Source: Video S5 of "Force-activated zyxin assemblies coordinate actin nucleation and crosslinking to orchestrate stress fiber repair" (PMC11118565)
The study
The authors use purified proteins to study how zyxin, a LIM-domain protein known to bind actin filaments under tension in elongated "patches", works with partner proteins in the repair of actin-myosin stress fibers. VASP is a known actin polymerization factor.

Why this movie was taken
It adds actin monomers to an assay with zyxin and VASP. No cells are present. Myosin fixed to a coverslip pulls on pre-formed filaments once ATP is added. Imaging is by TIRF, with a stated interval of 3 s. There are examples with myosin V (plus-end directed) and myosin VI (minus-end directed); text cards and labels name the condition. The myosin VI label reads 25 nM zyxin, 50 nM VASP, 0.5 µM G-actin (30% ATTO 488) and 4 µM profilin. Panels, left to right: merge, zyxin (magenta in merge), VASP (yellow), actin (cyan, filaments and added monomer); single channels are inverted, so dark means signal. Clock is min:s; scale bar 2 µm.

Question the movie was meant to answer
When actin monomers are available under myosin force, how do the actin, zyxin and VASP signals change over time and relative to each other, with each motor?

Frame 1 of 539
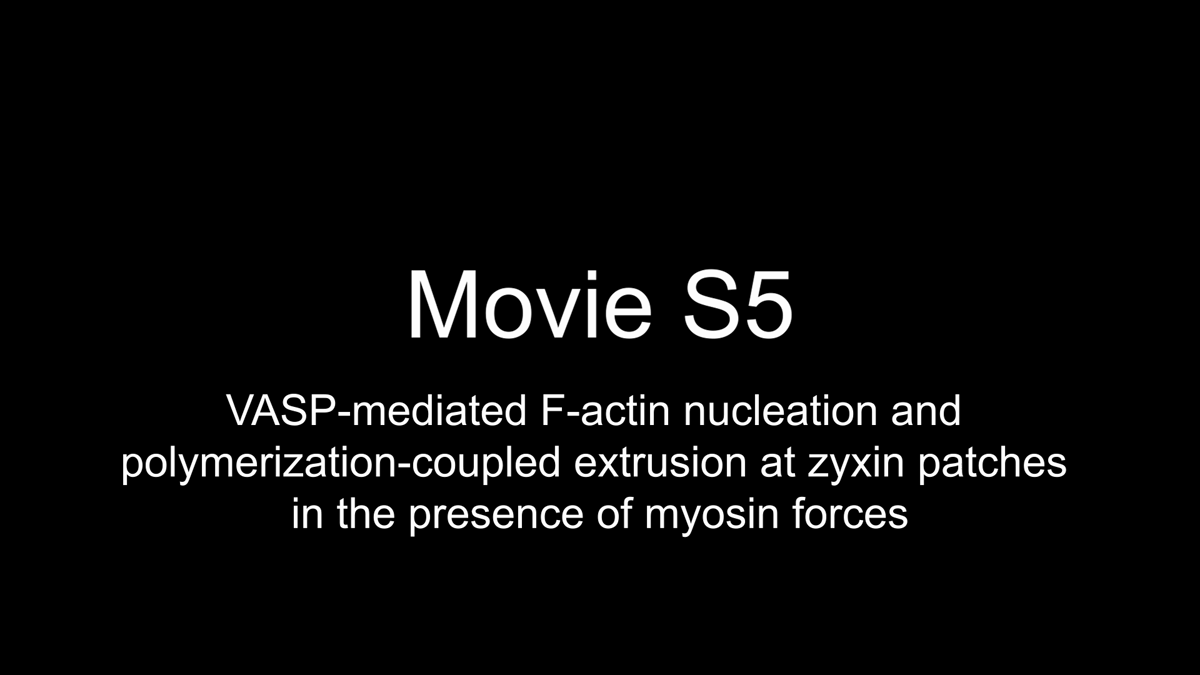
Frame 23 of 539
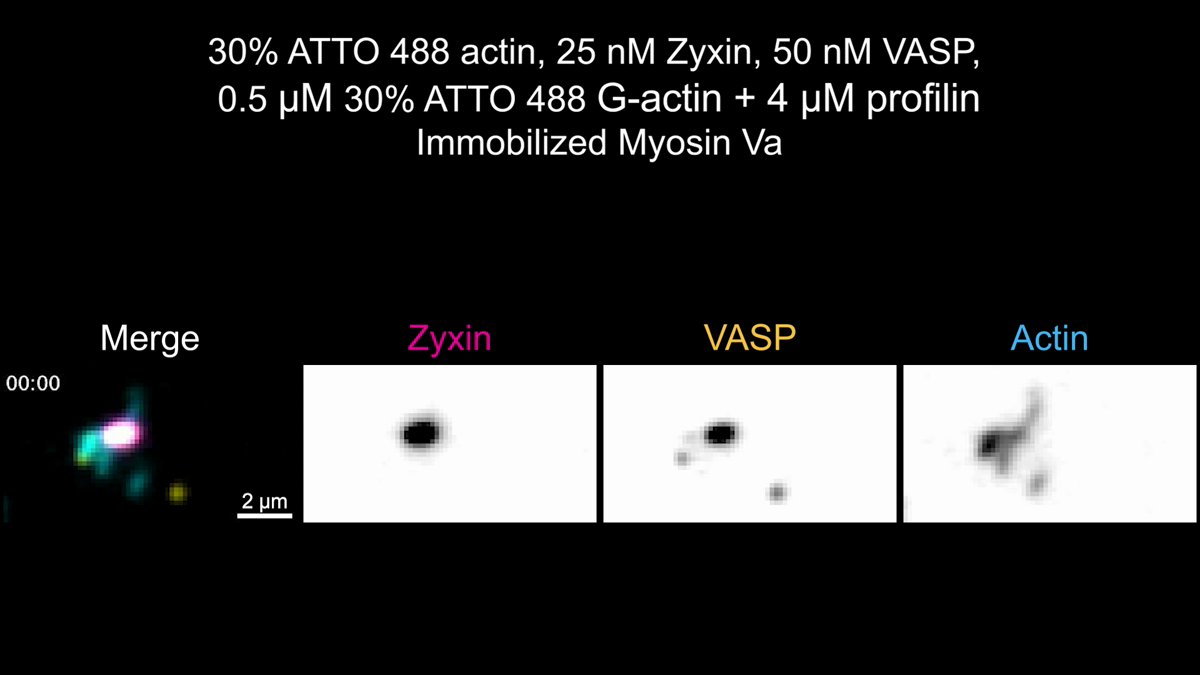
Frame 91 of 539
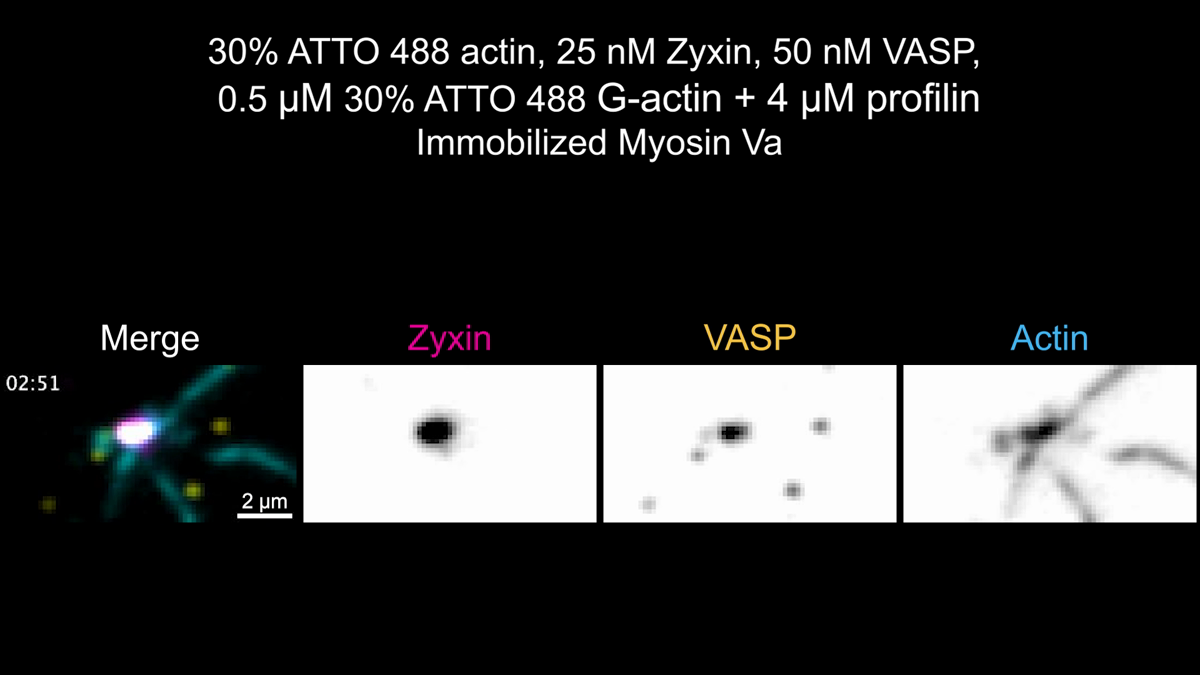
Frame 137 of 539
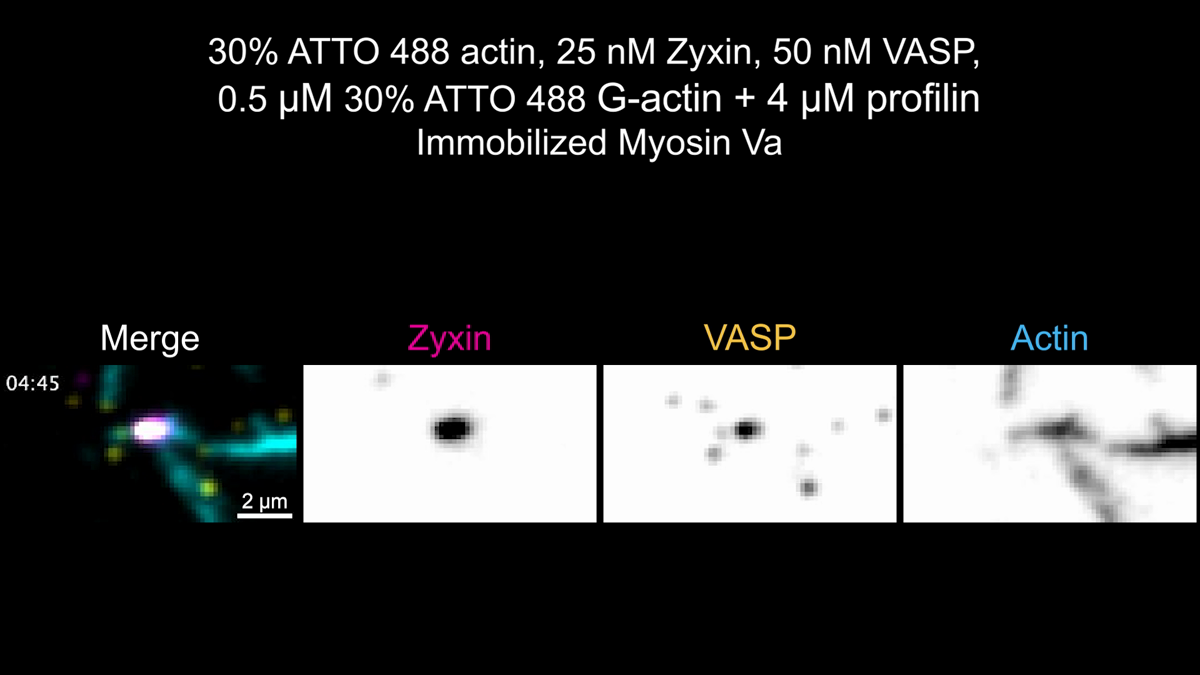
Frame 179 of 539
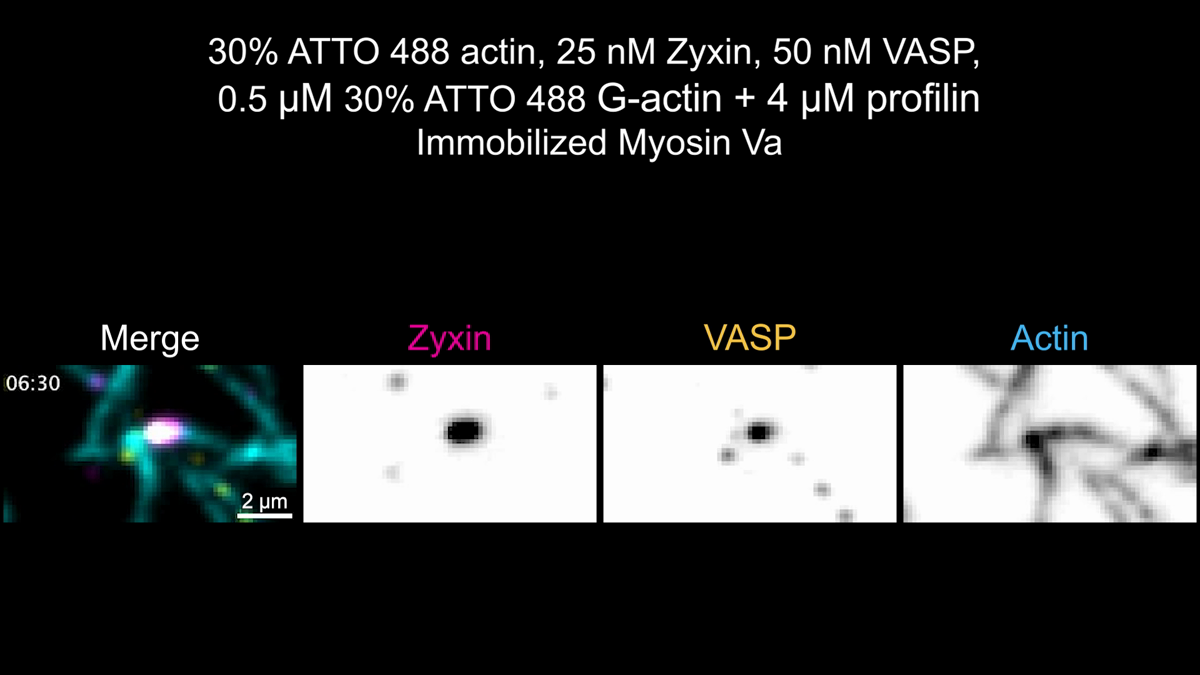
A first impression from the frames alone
An early attached arm lengthens several times more slowly than other arms and gliding filaments, in the range expected for polymerase-limited growth. Seen: the first long arm keeps its connection to the patch while its outer end advances about 1 µm per 30 s, roughly 33 nm/s. Later arms and free filaments move near 0.1 µm/s or faster. Known: unassisted barbed-end growth in 0.5 µM actin should be roughly 15 nm/s, and VASP can accelerate it. Inference: two speed classes may separate extrusion, where the motor waits for the polymerase at the base, from simple sliding of stored or captured filament. If so, this interval is the best candidate for real extrusion.

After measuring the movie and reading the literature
Slow actin arm shows no separate growth speed
One actin arm beside a zyxin patch does lengthen at a steady 33 nm/s, but it appears within a single 3-second frame, is seen apart from the patch in four frames, later proves to be two overlapping filaments, and its speed falls inside the range of ordinary moving filaments, so speed alone does not show that it is being made at the patch.

Whether this arm is made at its base cannot be settled here: no movie varies monomer, caps ends or adds second-colour actin. What can be tested is whether the arm is one attached filament and whether it belongs to a slow class. The sample is one arm in one clip.

The tip speed is real. With repeated frames removed, patch-to-tip length grows at 33 nm/s from 33 to 108 s.

Continuity fails in part. At 12 s the sector is near background; at 15 s it holds a 2 µm filament, too much for one barbed end in 3 s, and neighbouring actin loses no matching signal. A filament swinging or landing into the TIRF layer is the likely source, though this is inferred. In four consecutive frames, 30-39 s, the arm is a rod with its tail about 1 µm from the patch. Figure 4B shows that gap under the arrowhead marking nucleation or polymerization. Against detachment, 27 of 32 frames show a filament-bright link, and a gap may be a raised segment. However, a second filament overlaps from 51 s, bases fork at 78 s, and two filaments are seen at 120 s, so the late link need not belong to the outer filament.

The slow class is not resolved. Of 33 directed tracks, 12 are at least twice as fast as the arm and 2 at least three times. Attached and free ends have the same median, 48 nm/s (11 and 13 tracks). Log speeds fit one component and Silverman's test does not reject one mode; linear BIC prefers three, one being a single track. Other tracks in the same interval were all faster, but there are very few. Movie S1, without monomer, has median 46 nm/s over 270 tracks, under somewhat different motor and ATP conditions.

Two ordinary processes could add to the slow advance. The source already plots zyxin-tethered ends moving slowly and then faster after rupture, without monomer. The separate rod also gains length at 18-27 nm/s, near normal barbed-end growth, but its length is flat over 33-39 s and its identity was not followed through the overlap.

The paper describes extrusion and fragmentation and plots box intensity; I found no arm speeds in the text and figures read. Anchored growth against motor pull has been measured for formin Cdc12. I put the landed, gliding filament at 0.6 and polymerase-limited extrusion at about 0.15. This concerns one arm and does not challenge the paper's population-level increase in actin. A two-colour monomer chase would decide.

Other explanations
1. Polymerase-limited extrusion from patch-bound VASP (first reader). For: steady 33 nm/s; link in 27 of 32 frames; slower than the other tracks in the same interval. VASP at 50 nM gives about 25 subunits/s at 2 µM actin, about 17 nm/s scaled to 0.5 µM (my arithmetic). Against: 4 gap frames; 2 µm already at onset; no resolved slow class. 0.15.
2. Tethering or drag: the patch holds the filament and slows its gliding without growth. For: the source plots zyxin-tethered ends dropping from about 0.06 µm/s towards 0-0.02 during stall, then 0.05-0.1 after rupture, with no monomer (Figs 1G, S1F, S1I). Against: the arm lengthens, and ends tracked after the arm came apart move at only 39-44 nm/s. 0.15.
3. Growth of a gliding filament away from the patch. For: net lengthening 18-27 nm/s, near ordinary growth of about 15 nm/s (established knowledge). Against: flat length over 33-39 s; blurred ends; untracked identity. 0.4 as a contributor, compatible with the best explanation.
4. Visible stored actin sliding out: the left mass does not drop at 15 s; it does fall from 221 to 104 at 39-48 s. 0.05.
5. Drift or repeated frames: removed by patch-relative lengths and unique frames. Rejected.

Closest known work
PMC11118565 (opened; the source, nearest): same arm called nucleated and extruded; tethered-versus-free speeds plotted for zyxin bridges without monomer; no arm speeds with monomer. 
PMC5614989 (opened): formin Cdc12 anchored to a bead or glass while myosin pulls; growth about 30 against pulling about 100 nm/s. Same logic; differs in polymerase and in having proven attachment. 
PMC4543927 (opened): VASP barbed-end rates, no motors. 
PMC12757075 (opened): actomyosin-dependent alpha-catenin, vinculin and VASP assembly that promotes actin nucleation. 
Left as new: only that this marked arm is not one continuous patch-to-tip filament throughout, a caveat rather than a discovery.

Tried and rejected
End-tracker with a 14 px gate, biased to slow ends; replaced by a 25 px gate checked on synthetic filaments at 30-200 nm/s and at S1 scale, where it fails at 200 nm/s. Arc length alone looks like clean growth but spans a gap and a second filament. Rod lengths at 42-48 and 123-138 s discarded because the path ran into another filament. The bright crossing spot was rejected as a fiducial. My earlier wording, that the arm is simply detached, was narrowed after counting 27 of 32 frames with a link.

